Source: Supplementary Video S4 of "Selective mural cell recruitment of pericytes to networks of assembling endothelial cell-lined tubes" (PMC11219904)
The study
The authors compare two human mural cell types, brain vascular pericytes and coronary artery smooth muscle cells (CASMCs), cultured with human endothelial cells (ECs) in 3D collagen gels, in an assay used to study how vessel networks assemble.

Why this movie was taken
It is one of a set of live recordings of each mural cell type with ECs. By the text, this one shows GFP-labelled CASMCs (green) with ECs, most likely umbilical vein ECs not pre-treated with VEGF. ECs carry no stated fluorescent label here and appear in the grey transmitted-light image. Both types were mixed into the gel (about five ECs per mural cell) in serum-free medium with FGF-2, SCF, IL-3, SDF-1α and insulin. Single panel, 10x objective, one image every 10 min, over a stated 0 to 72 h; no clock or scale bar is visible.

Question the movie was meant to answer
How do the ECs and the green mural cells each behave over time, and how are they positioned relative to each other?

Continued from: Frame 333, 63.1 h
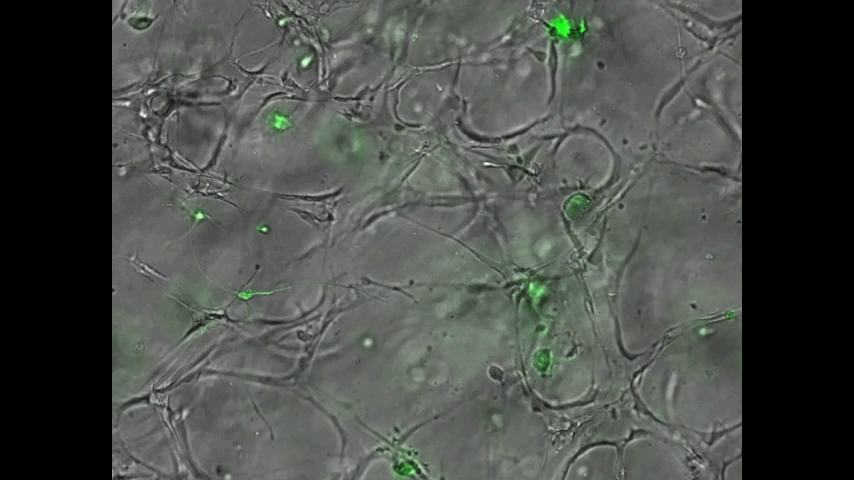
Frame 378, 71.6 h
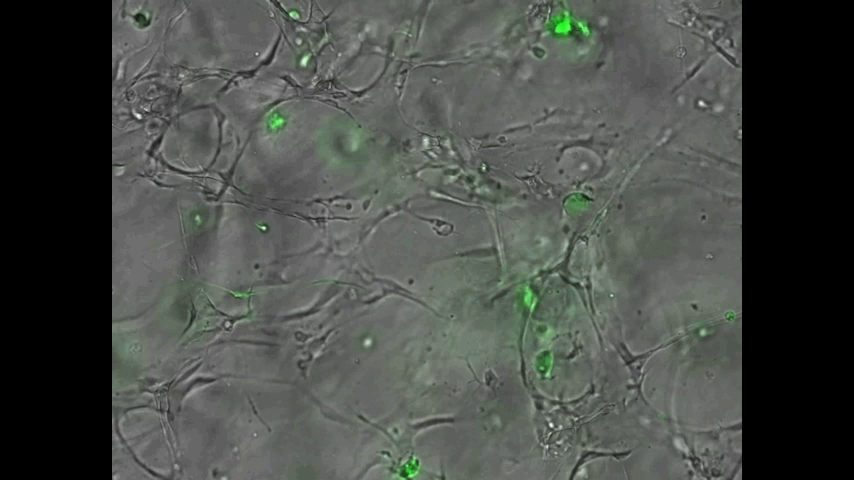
The ECs end this interval still rewiring, with the centre losing more links than it secures. They pull away from the spiky CASMC: the strand beneath it withdraws by about 66 h into the junction above the spread CASMC, and the ring beside it opens by about 67 h. The thin strand from the left to the spread CASMC detaches by 66 h, and an EC retracts into a short spindle. Traction without stable anchorage probably explains this, although some granular bodies in the central cluster may be dying cells.

Repair continues: that cluster sends down a process from about 67-69 h that nearly reaches the spread CASMC's junction by 71.6 h, while at left a strand closes beside the round CASMC by about 69 h.

The lower-left CASMC keeps its long process near an EC strand and appears to add a short one down to the EC cord below it, so it is anchored at several points without enclosing any cord. Most mural bodies stay put. Mural coverage is sparse and no lumen is proven.

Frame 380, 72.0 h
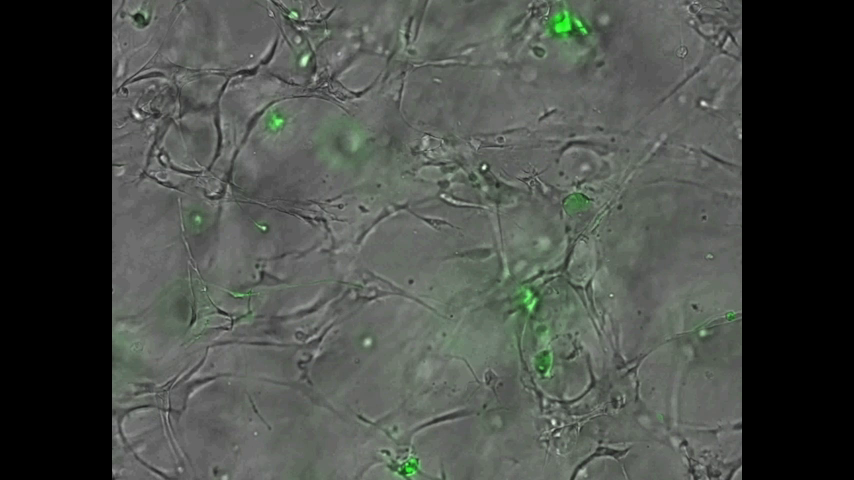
The ECs finish the recording still moving and exchanging links around nearly stationary CASMCs. The process from the central cluster gains a broader foot and comes closer to the junction above the spread CASMC, perhaps preparing to join. To its right, the EC strand from this junction continues toward the lower-right branch point, and the rounded EC near the central cluster stretches into a pointed spindle. That cell has switched between spindle and round within about the last hour, so its rounding was not death. An EC strand beside the lowest CASMC also lengthens.

These shifts are of ordinary size for this culture and continue movements already under way, so they fit steady adhesion-based traction rather than a sudden event; the new contacts are still provisional.

The spiky, spread and round CASMCs hold their places. Overall, ECs did most of the reaching, while many CASMCs extended only locally; several others travelled far to or along EC cords, but lasting coverage stayed sparse and no lumen was proven.

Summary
ECs build the network by extending processes into collagen, pulling and linking, probably through integrins, actin and MT1-MMP; none of these was imaged. At 0 h both cell types are mostly separate and rounded. ECs send out long processes by 3 h, line up by about 8-14 h and form branched cords by 18 h. Closed loops appear from about 26 h.

The network never settles. ECs lose links around 35-39 h, rebuild by 42.6 h, dismantle the centre by 46 h and refill it by 49.4 h. They then keep exchanging links to 72 h, when the central cluster looks granular and sparse. Unstable anchorage and unbalanced traction probably drive this, perhaps with some EC death.

CASMCs engage later, at about 4-18 h, and unevenly: some grow spikes or long processes, while others stay compact. Many stay near where they were seeded, but several travel far. No EC lumen is proven, so "cords" is safer than "tubes". The file holds 287 distinct images, which at 10 min each would span 48 h, so the 72 h clock, and hence every rate, is uncertain.

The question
The movie answers partly. ECs elongate, join and do most of the reaching. CASMCs split into two behaviours. The spiky, round, brightest, lowest and right-edge cells stay within about one EC width throughout. Others move five or more EC widths to or along EC cords: the upper-left cell (mostly 18-30 h), the lower-left cell (27-39 h), probably the small central cell (14-35 h), and the weakly GFP-positive cell (39-55 h). Yet contacts often fail. A related study from this assay counts a mural cell as recruited only if most of its body lies, elongated, on the tube (PMC11560913); few CASMCs would qualify at 72 h, so homing occurs but coverage is weak. In another movie of the paper (probably pericytes, identity unconfirmed), many more GFP cells end on or beside cords. A single focal plane and unlabelled ECs leave depth and true attachment unresolved.

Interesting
First, ECs rebuild near lost links: the central strand fades by 46.2 h and refills by about 48 h. Old matrix tunnels may guide regrowth; in related assays, ECs remodel within existing tunnels without MT1-MMP (PMC9441561). I am confident of the regrowth but not of the tunnels. Collagen reflection imaging, with MT1-MMP inhibited after network formation, could test this.

Second, the spiky CASMC loses most of its fringe and is smooth and round at 49.4 and 72.0 h, yet keeps its GFP. Engagement may be reversible through lost adhesion, or the cell may be declining. The shape change is clear, its cause is not. Actin, adhesion and viability reporters would help.

Third, mural travel along ECs can reverse: one cell reaches a bundle's branch point by 54 h and leaves it by 62 h, and the weakly GFP-positive cell draws back after 56 h. Movement may therefore be separable from stable attachment, perhaps because basement membrane is lacking; passive pulling is also possible. My confidence is moderate. Labelled ECs in 3D imaging, PDGF receptor-β inhibition and laminin or collagen IV staining could distinguish these explanations.

